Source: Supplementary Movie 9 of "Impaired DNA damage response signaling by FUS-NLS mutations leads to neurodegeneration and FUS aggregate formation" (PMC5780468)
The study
The authors make spinal motor neurons from induced pluripotent stem cells of healthy people and of ALS patients with mutations in the nuclear localization signal of FUS, and test how DNA damage signalling relates to the state of the neurons.

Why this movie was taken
To follow lysosomes in living axons under different drugs. Neurons sit on one side of a microfluidic chamber and send axons through 900 µm channels. Left column: channel exit (distal); right: channel entry, near the cell bodies (proximal). Yellow: Lysotracker Red, which marks lysosomes. Rows, top to bottom: control mock; FUS mutant mock; control with PARP1 inhibitor added proximally, then distally; FUS mutant with PARG inhibitor added proximally, then distally; FUS mutant with DNA-PK inhibitor proximally; FUS mutant with AdOx (blocks arginine methylation) proximally. Day 21, drugs on for 72 h. Widefield; printed clock 0 to 119.4 s, about 0.6 s per frame. Scale bar 10 µm.

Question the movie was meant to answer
How do lysosomes move at each axon position, and does this depend on genotype, drug or the side where the drug is added?

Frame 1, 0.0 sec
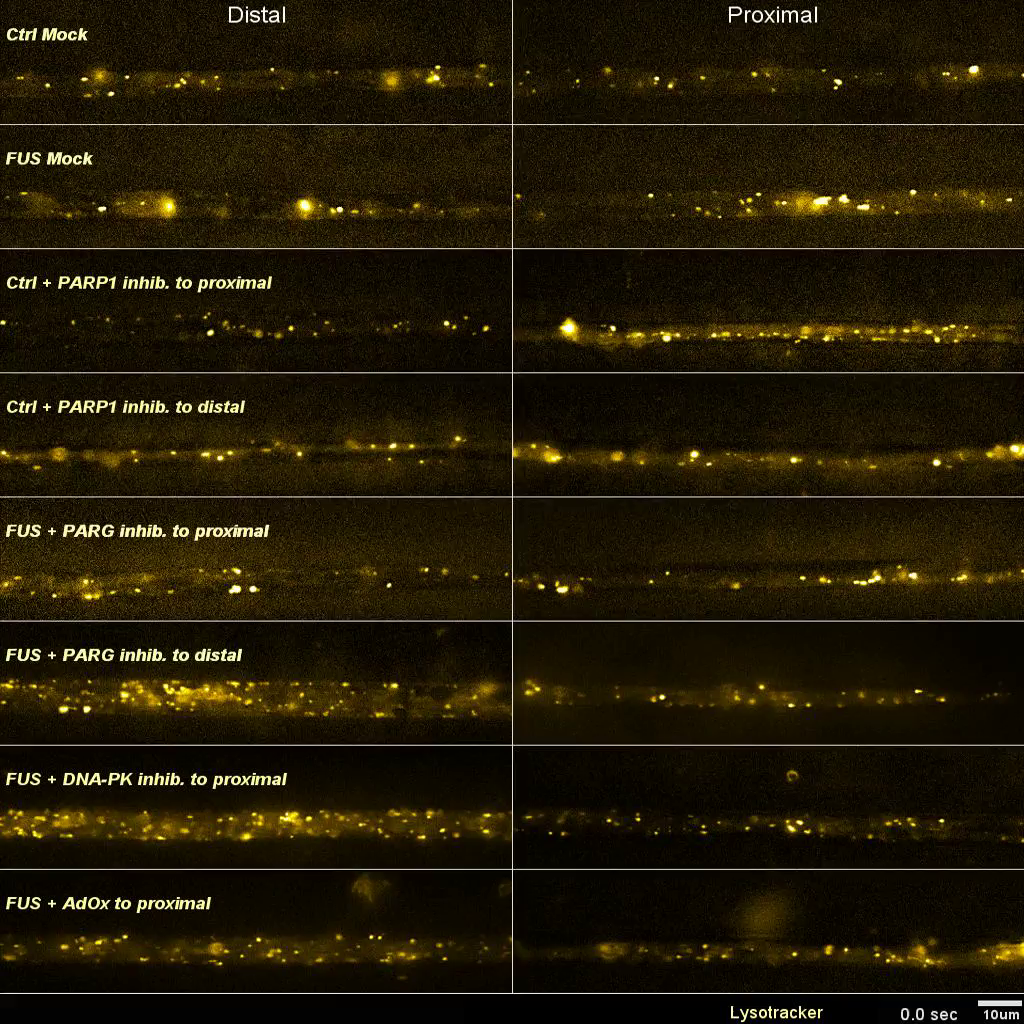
Spinal motor neurons have sent bundles of axons through narrow channels, and Lysotracker, which accumulates in acidic compartments, marks the lysosomes and late endosomes inside them. In axons generally, microtubules point their plus ends toward the tip, so kinesins carry these organelles outward while dynein brings them back toward the soma, where much of the degradation is completed. ATP, intact tracks and motor adaptors keep this traffic running.

The experiment asks whether nuclear DNA damage signalling controls that traffic far away. PARP1 builds poly(ADP-ribose) at DNA breaks, which helps recruit FUS, and PARG removes it; DNA-PK can promote FUS export to the cytoplasm, while blocking arginine methylation can restore nuclear import of mutant FUS. Because the nuclei lie on the proximal side, adding a drug there or distally separates nuclear from local axonal action.

At this moment all axon bundles hold acidic puncta at both positions, so none has lost its lysosomes. Mock-treated distal FUS axons contain two large, bright bodies, perhaps clustered lysosomes or axonal swellings, whereas distal FUS axons given DNA-PK inhibitor are packed with small puncta. Density also depends on how many axons share a channel, and a single frame cannot show which organelles move.

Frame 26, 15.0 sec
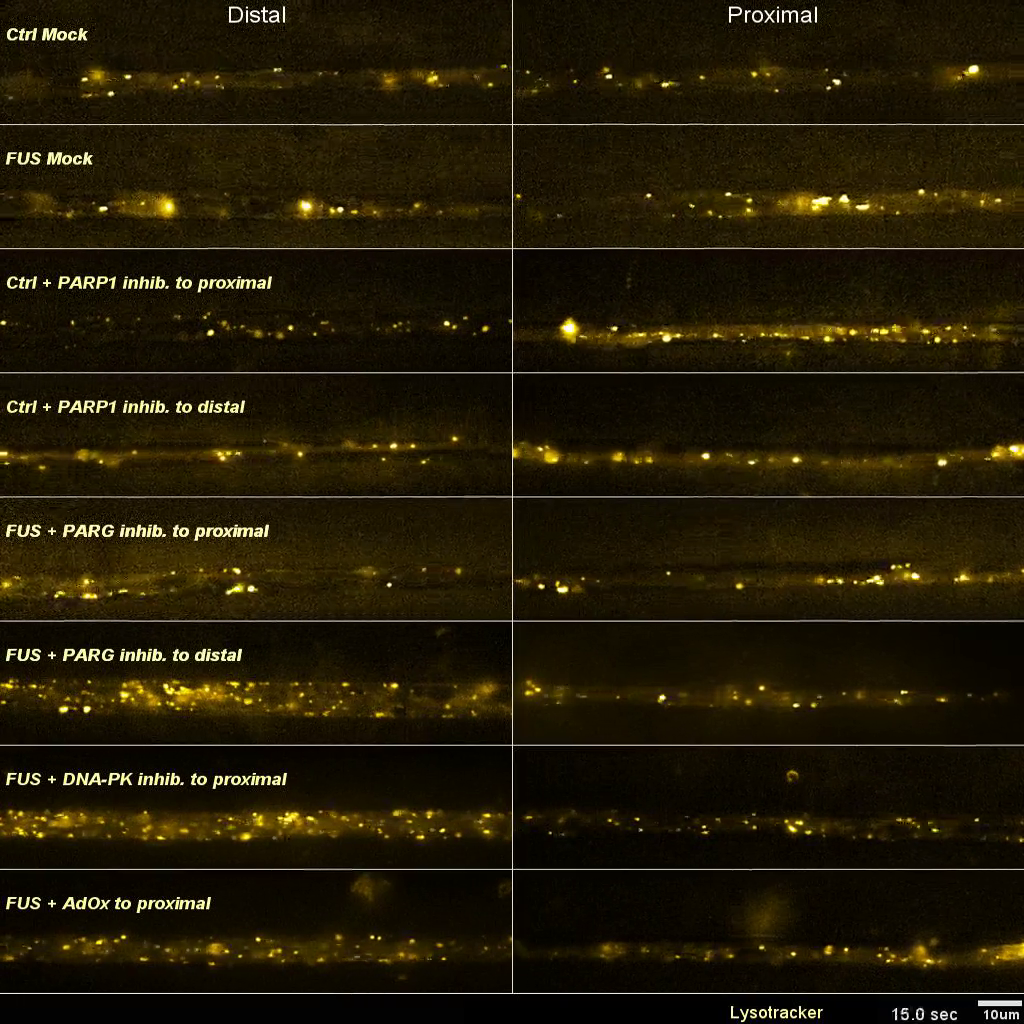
Lysosomes are now sorting into a moving and a parked population, and the parked one dominates in mock-treated distal FUS axons. Their two large acidic bodies and most of the small puncta hold position for 15 s, long enough for a motor-driven organelle to travel several micrometres. In the proximal FUS axons the bright cluster also stays put, but some smaller puncta around it shift, so the transport machinery is at least partly working there.

Control axons exchange lysosomes at both positions: distally one runs about 18 µm while others remain docked, and proximally new ones appear between fixed neighbours. PARP1 inhibition on the proximal side leaves the distal control pattern almost unchanged, whereas with distal inhibitor several distal puncta relocate. This hints that the nuclear side matters, probably by way of PARP1 in the nucleus.

Treated FUS axons already differ distally. With DNA-PK inhibitor a lysosome crosses about 6 µm of the crowded bundle within 5 s, with AdOx another covers about 14 µm at over 2 µm/s, and with proximal PARG inhibitor small puncta shift by several micrometres. With distal PARG inhibitor an equally dense bundle stays still, so crowding is not what hides movement there.

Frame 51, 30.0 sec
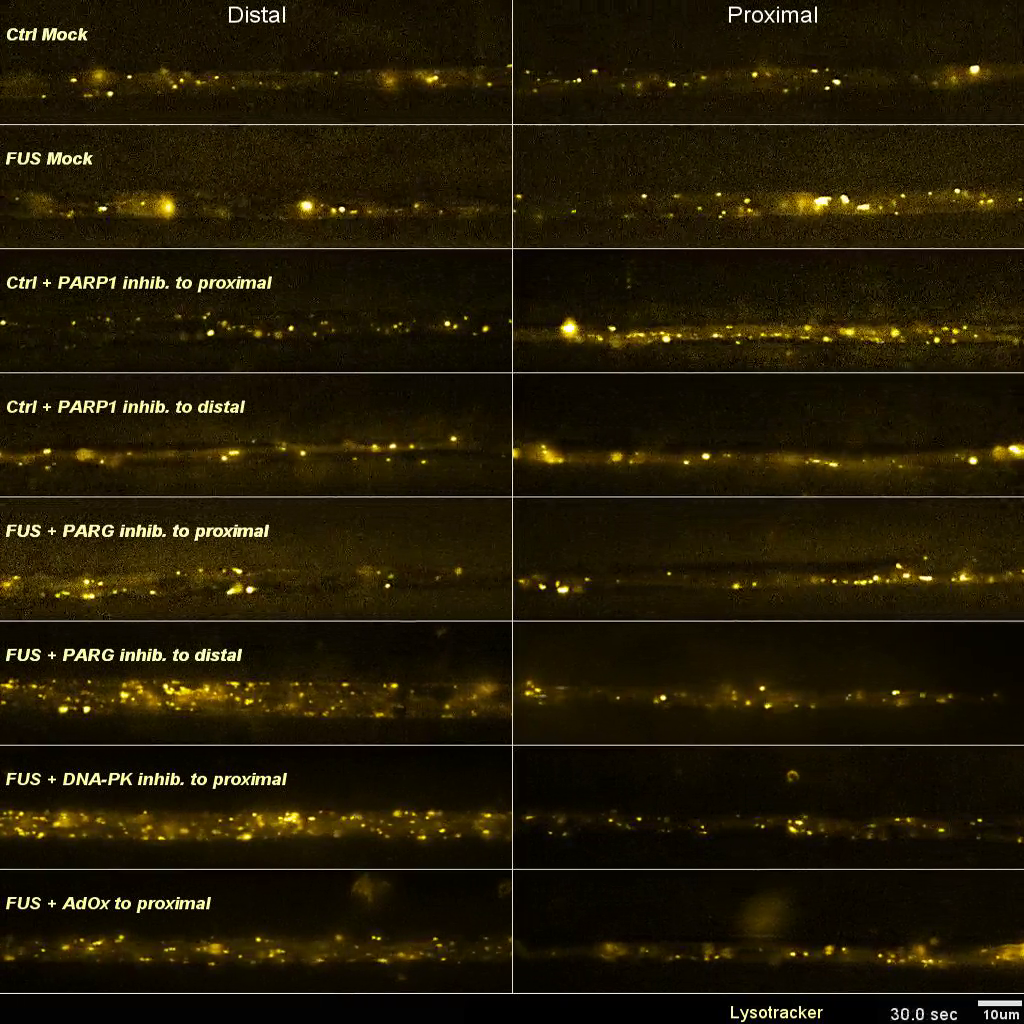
The motors of proximal axons are moving lysosomes in stop-and-go runs, and mutant FUS axons do this too. In mock-treated proximal FUS axons, one lysosome on the soma side of the bright cluster stays nearly docked until about 22 s, then travels roughly 7 µm away from the cluster, which itself never shifts. These axons therefore still have usable tracks and active motors near the soma.

In control axons with PARP1 inhibitor on the distal side, a large proximal lysosome likewise waits and then advances about 7 µm. A smaller one runs at about 1 µm/s, a speed typical of kinesin or dynein, until it overlaps a parked neighbour, and the pair then shifts onward. Contact or fusion cannot be told apart here. If the panels keep the chamber's orientation, all these runs head toward the soma, probably driven by dynein.

Mock-treated distal FUS lysosomes remain parked, and proximal PARP1 inhibition again leaves most distal control lysosomes fixed while several proximal ones rearrange, so the arrest is position-dependent rather than axon-wide. Distal FUS axons given AdOx behave differently: one lysosome advances about 14 µm toward the presumed soma, which fits restored long-range transport.

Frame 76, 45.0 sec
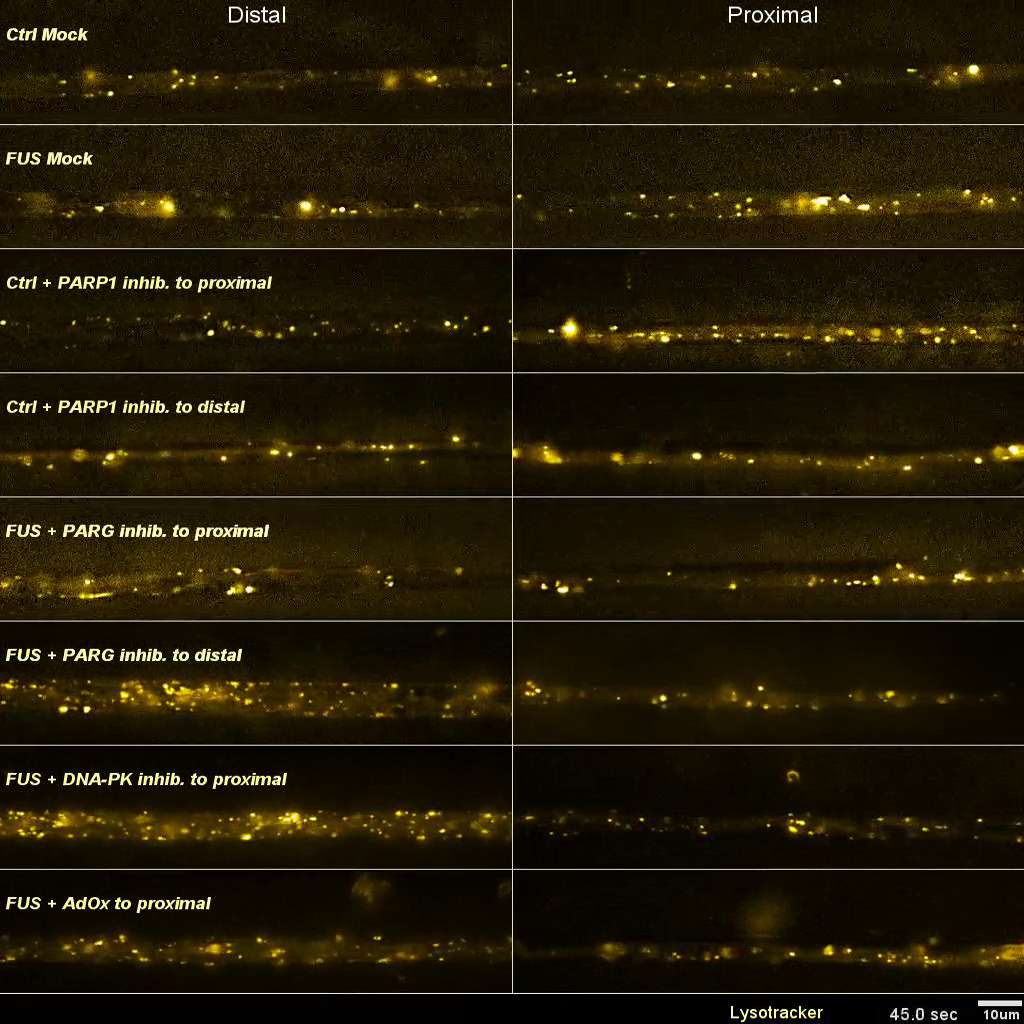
Motor traffic continues close to the soma, and it now looks bidirectional within one bundle. In the proximal control axons with distal PARP1 inhibitor, a small lysosome passes a large one and gains roughly 15 µm toward the presumed soma side, while the large one slips about 2 µm the other way. They may ride different axons, or the large one may be caught in a tug-of-war between kinesin and dynein. Further along, a tight group of lysosomes spreads into separate puncta, with the front one advancing about 16 µm at close to 1 µm/s. At least these neighbours were overlapping rather than fused.

Distally, mock-treated FUS lysosomes remain parked, as do most in controls with proximal PARP1 inhibitor, whereas mock control axons keep exchanging theirs. Nearly 45 s of arrest makes a brief pause an unlikely explanation.

Distal FUS axons with proximal PARG inhibitor or DNA-PK inhibitor are not arrested in this way: single lysosomes creep about 6 to 7 µm through the bundle. Their counterparts with distal PARG inhibitor do not move. In the proximal axons of the proximal PARG group a bright lysosome advances about 6 µm, but untreated proximal FUS axons move lysosomes too, so that says little about the drug.

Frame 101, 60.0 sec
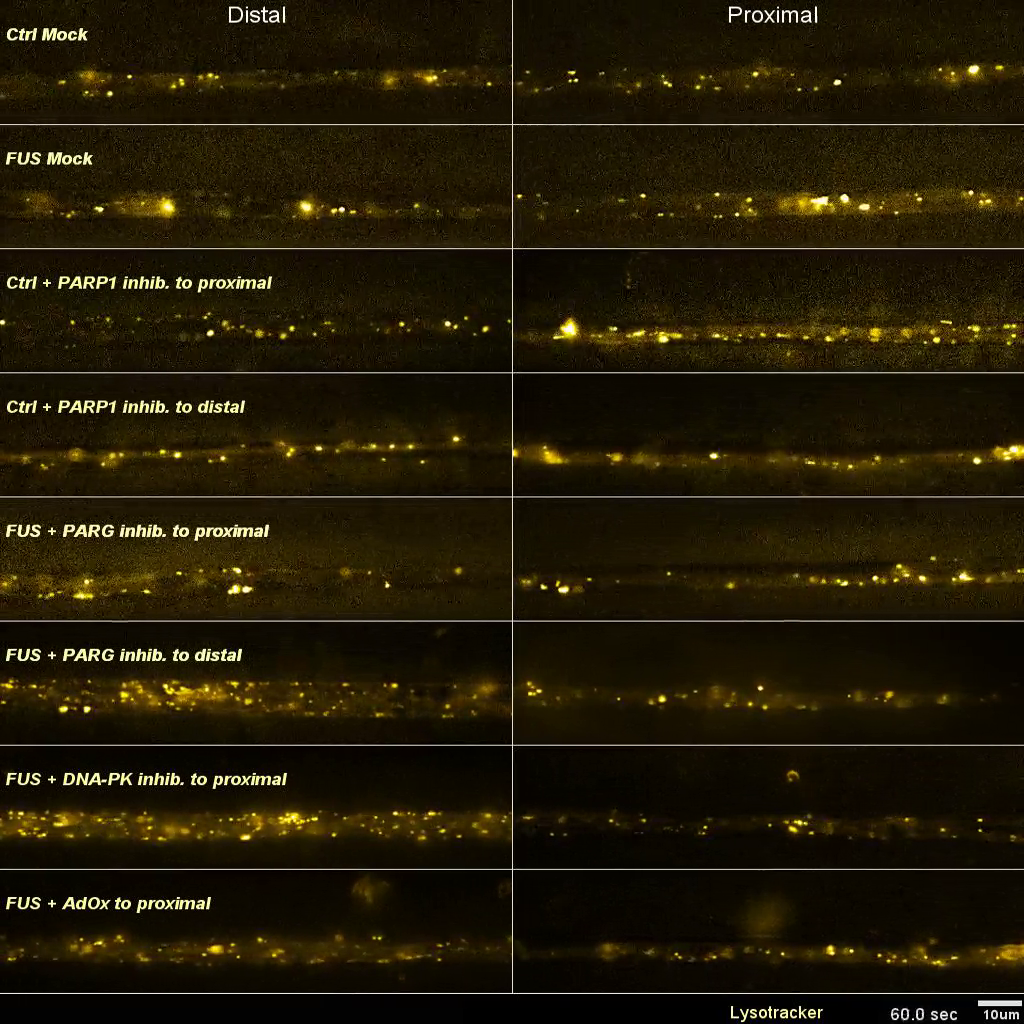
Long outward transport appears in the proximal control axons with distal PARP1 inhibitor. From about 50 s a bright tight pair of lysosomes runs away from the presumed soma, covering roughly 25 µm at 2.6 µm/s, and a fainter one goes the same way at about 2 µm/s, probably on a fast kinesin. The large lysosome beside them reverses: after slipping outward it hesitates until about 53 s, then advances roughly 4 µm toward the presumed soma at about 0.6 µm/s. One organelle going both ways on one path strengthens the idea that it carries opposing motors, with control passing between them.

Distally, these same axons turn lysosomes over. With proximal PARP1 inhibitor, most distal lysosomes instead hold their places, although proximal ones rearrange, so energy and tracks near the soma seem sufficient. Mock-treated FUS axons still hold their large distal bodies and proximal cluster in place after 60 s.

Treated FUS axons recover distal traffic to different degrees. With AdOx one lysosome adds about 13 µm, with DNA-PK inhibitor another adds about 11 µm, and with proximal PARG inhibitor small puncta run both ways. With distal PARG inhibitor none move.

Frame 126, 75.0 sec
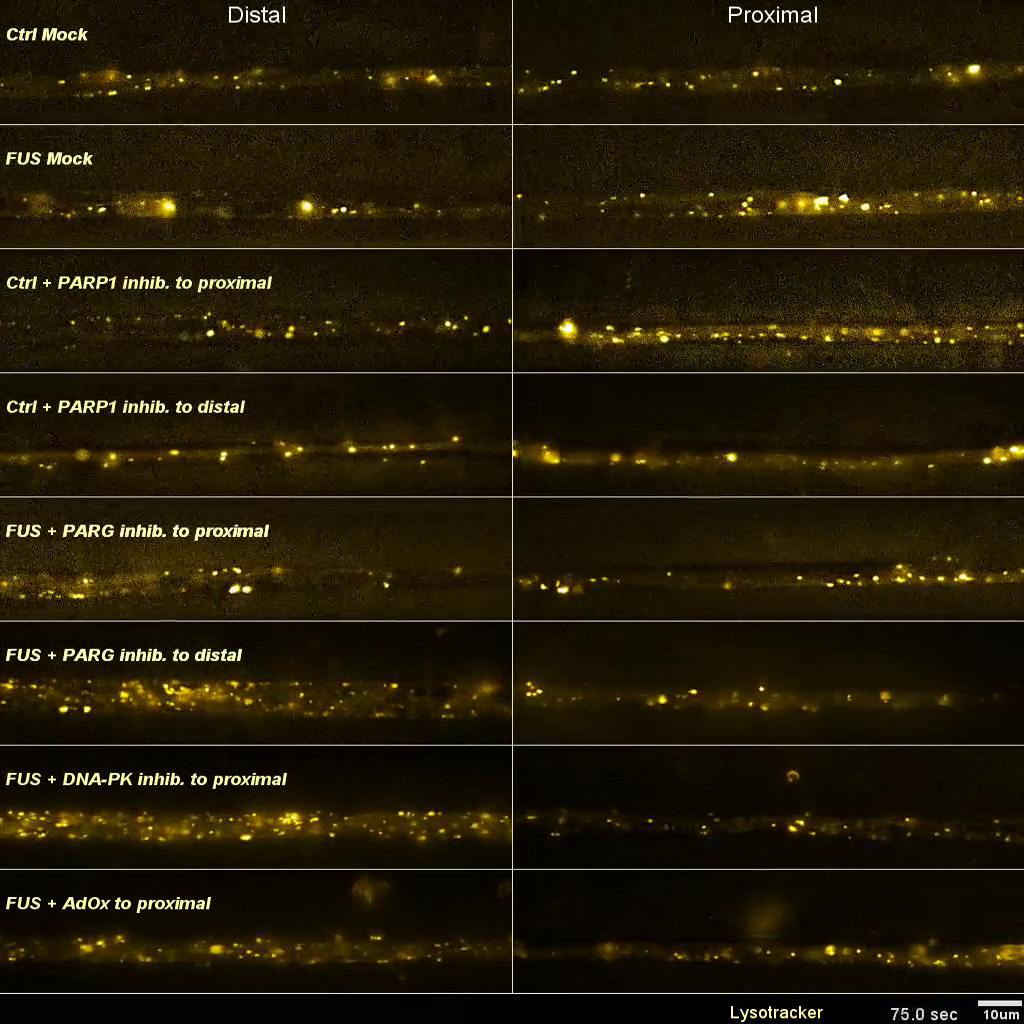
Outward transport now spans much of the proximal field. In control axons with distal PARP1 inhibitor, a tight pair of lysosomes, probably sharing one kinesin track, covers about 42 µm in 15 s at 2.8 µm/s. It passes the large lysosome, which pauses until about 65 s and then resumes its somaward run for some 4 µm, so both motor directions work side by side. In control axons with proximal PARP1 inhibitor a lysosome drawn into a streak also runs outward, over 25 µm at roughly 3 µm/s or faster between about 60 and 70 s. Motors near the soma therefore still work while most larger distal lysosomes in these axons stay docked; one small distal punctum is an exception, moving about 7 µm.

Mock-treated distal FUS axons hold both large bodies fixed, yet in their proximal axons a small lysosome runs several micrometres near an immobile cluster.

Distal FUS axons given AdOx move one lysosome about 11 µm toward the presumed soma, and those with proximal PARG inhibitor keep small puncta moving, whereas distal PARG inhibitor leaves the bundle frozen.

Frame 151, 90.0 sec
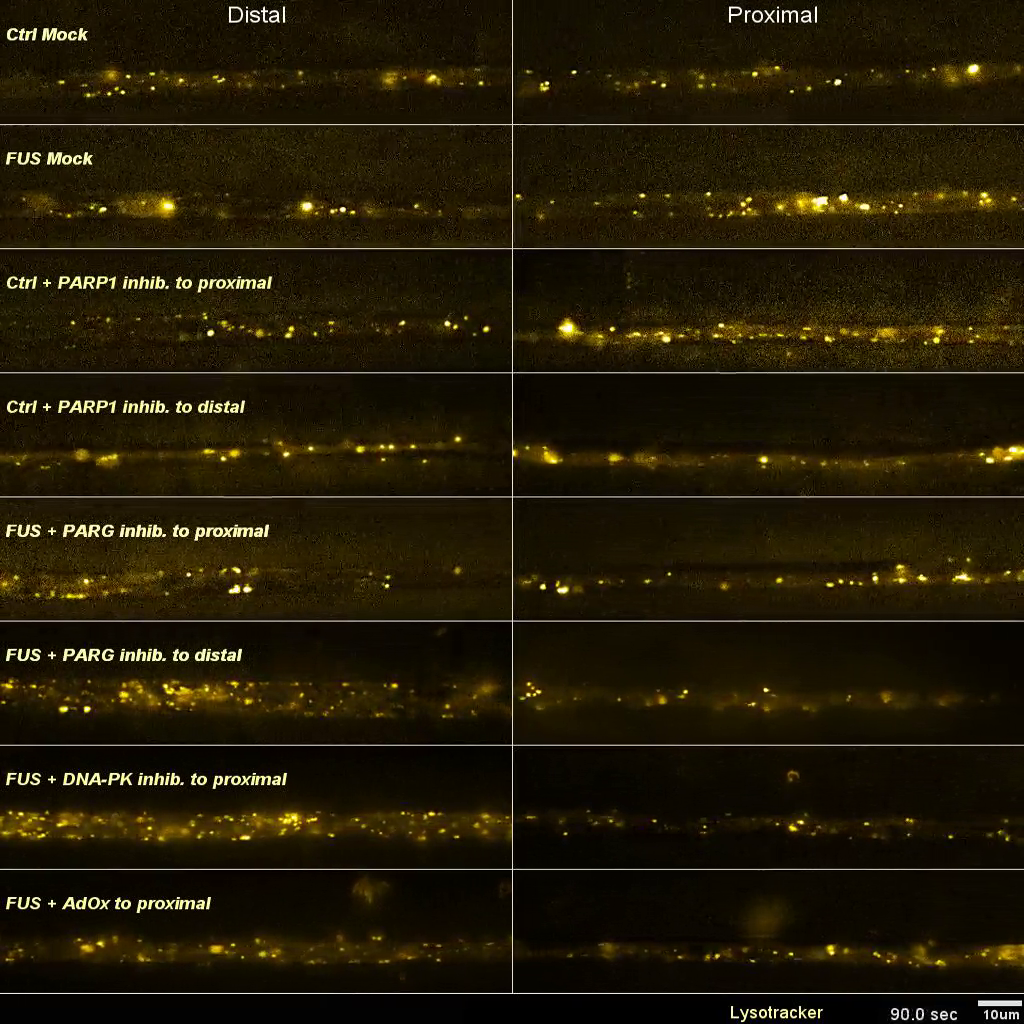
Dynein-type transport in the proximal control axons with distal PARP1 inhibitor keeps running in bursts. The large lysosome followed earlier waits until about 77 s, advances at 0.8 to 0.9 µm/s until about 83 s, then creeps on at about 0.3 µm/s, gaining some 7 µm toward the presumed soma. The slowing may reflect fewer engaged motors, opposing kinesin or a tether; the images cannot separate these. Distally, the same axons lose some puncta and gain others in new places, so drug at this end still spares local traffic.

With proximal PARP1 inhibitor, the larger distal lysosomes hold their positions again while small proximal ones reshuffle. Mock-treated FUS axons show the same split: both distal bodies stay fixed, while proximally a lysosome runs roughly 10 µm at about 1 µm/s.

With proximal PARG inhibitor, a distal FUS lysosome beside a parked bright cluster moves about 6 µm outward, so this is real displacement rather than a flicker. With DNA-PK inhibitor another distal one creeps about 7 µm somaward. With distal PARG inhibitor neither the bright pair nor the surrounding crowd of puncta moves.

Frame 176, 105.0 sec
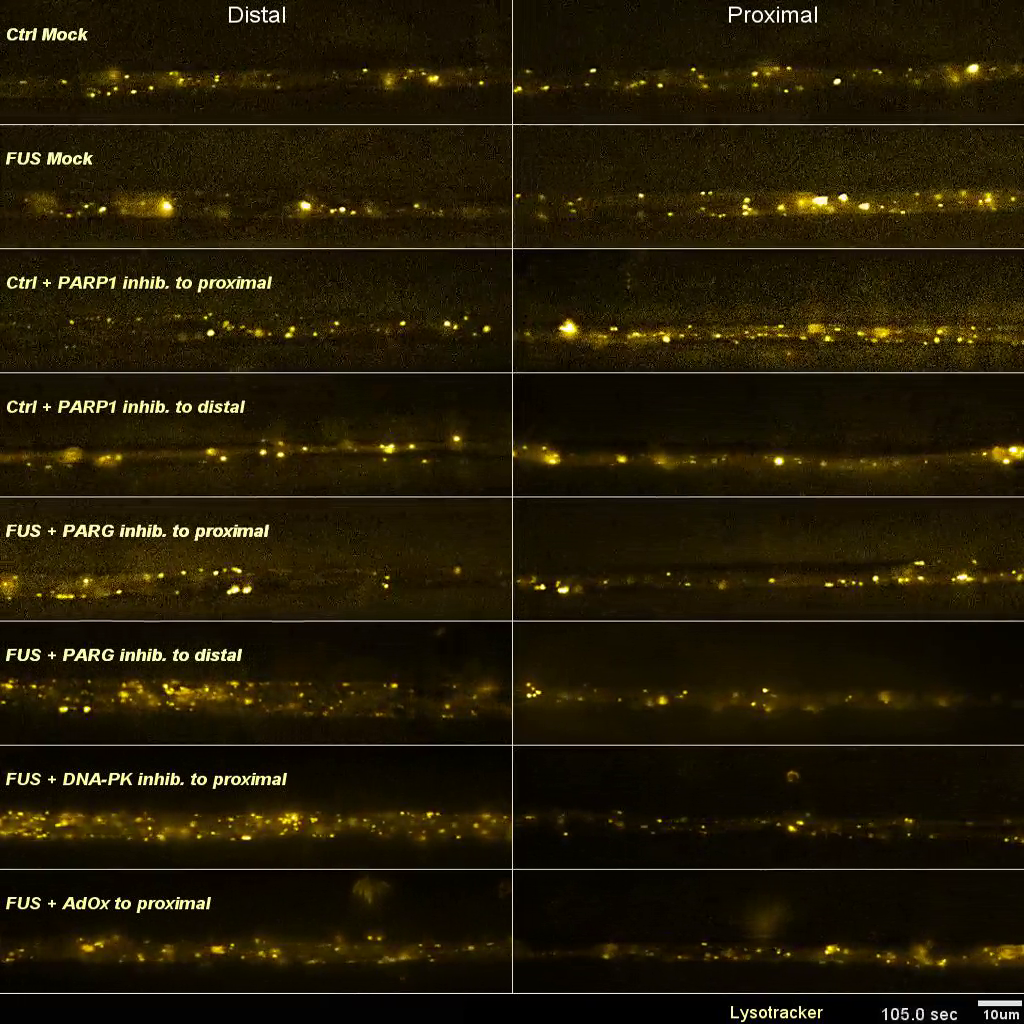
Slow, loaded transport now dominates for the large lysosome in the proximal control axons with distal PARP1 inhibitor. It barely moves until about 93 s, then creeps roughly 3 µm toward the presumed soma at about 0.25 µm/s, without returning to its earlier fast runs. A bright neighbour gains a little over 1 µm the same way while the cluster behind them stays fixed, so the whole bundle is not drifting, although local sliding or stretching of an axon could contribute. Otherwise, dynein is probably pulling against drag, tethers or opposing kinesin.

In the same axons distally, a diffuse acidic body travels about 6 µm somaward between 100 and 104 s and meets a parked one, which shifts about 2 µm outward; whether they fuse or only overlap cannot be told. With proximal inhibitor, most larger distal lysosomes remain docked.

Mock-treated FUS axons keep both distal bodies parked after 105 s, although a proximal lysosome runs about 9 µm. Distal FUS axons with DNA-PK inhibitor now carry a lysosome about 12 µm at over 1 µm/s through the dense bundle, and with AdOx one runs about 8 µm outward, both consistent with recovered transport, as are the rearranging puncta with proximal PARG inhibitor.

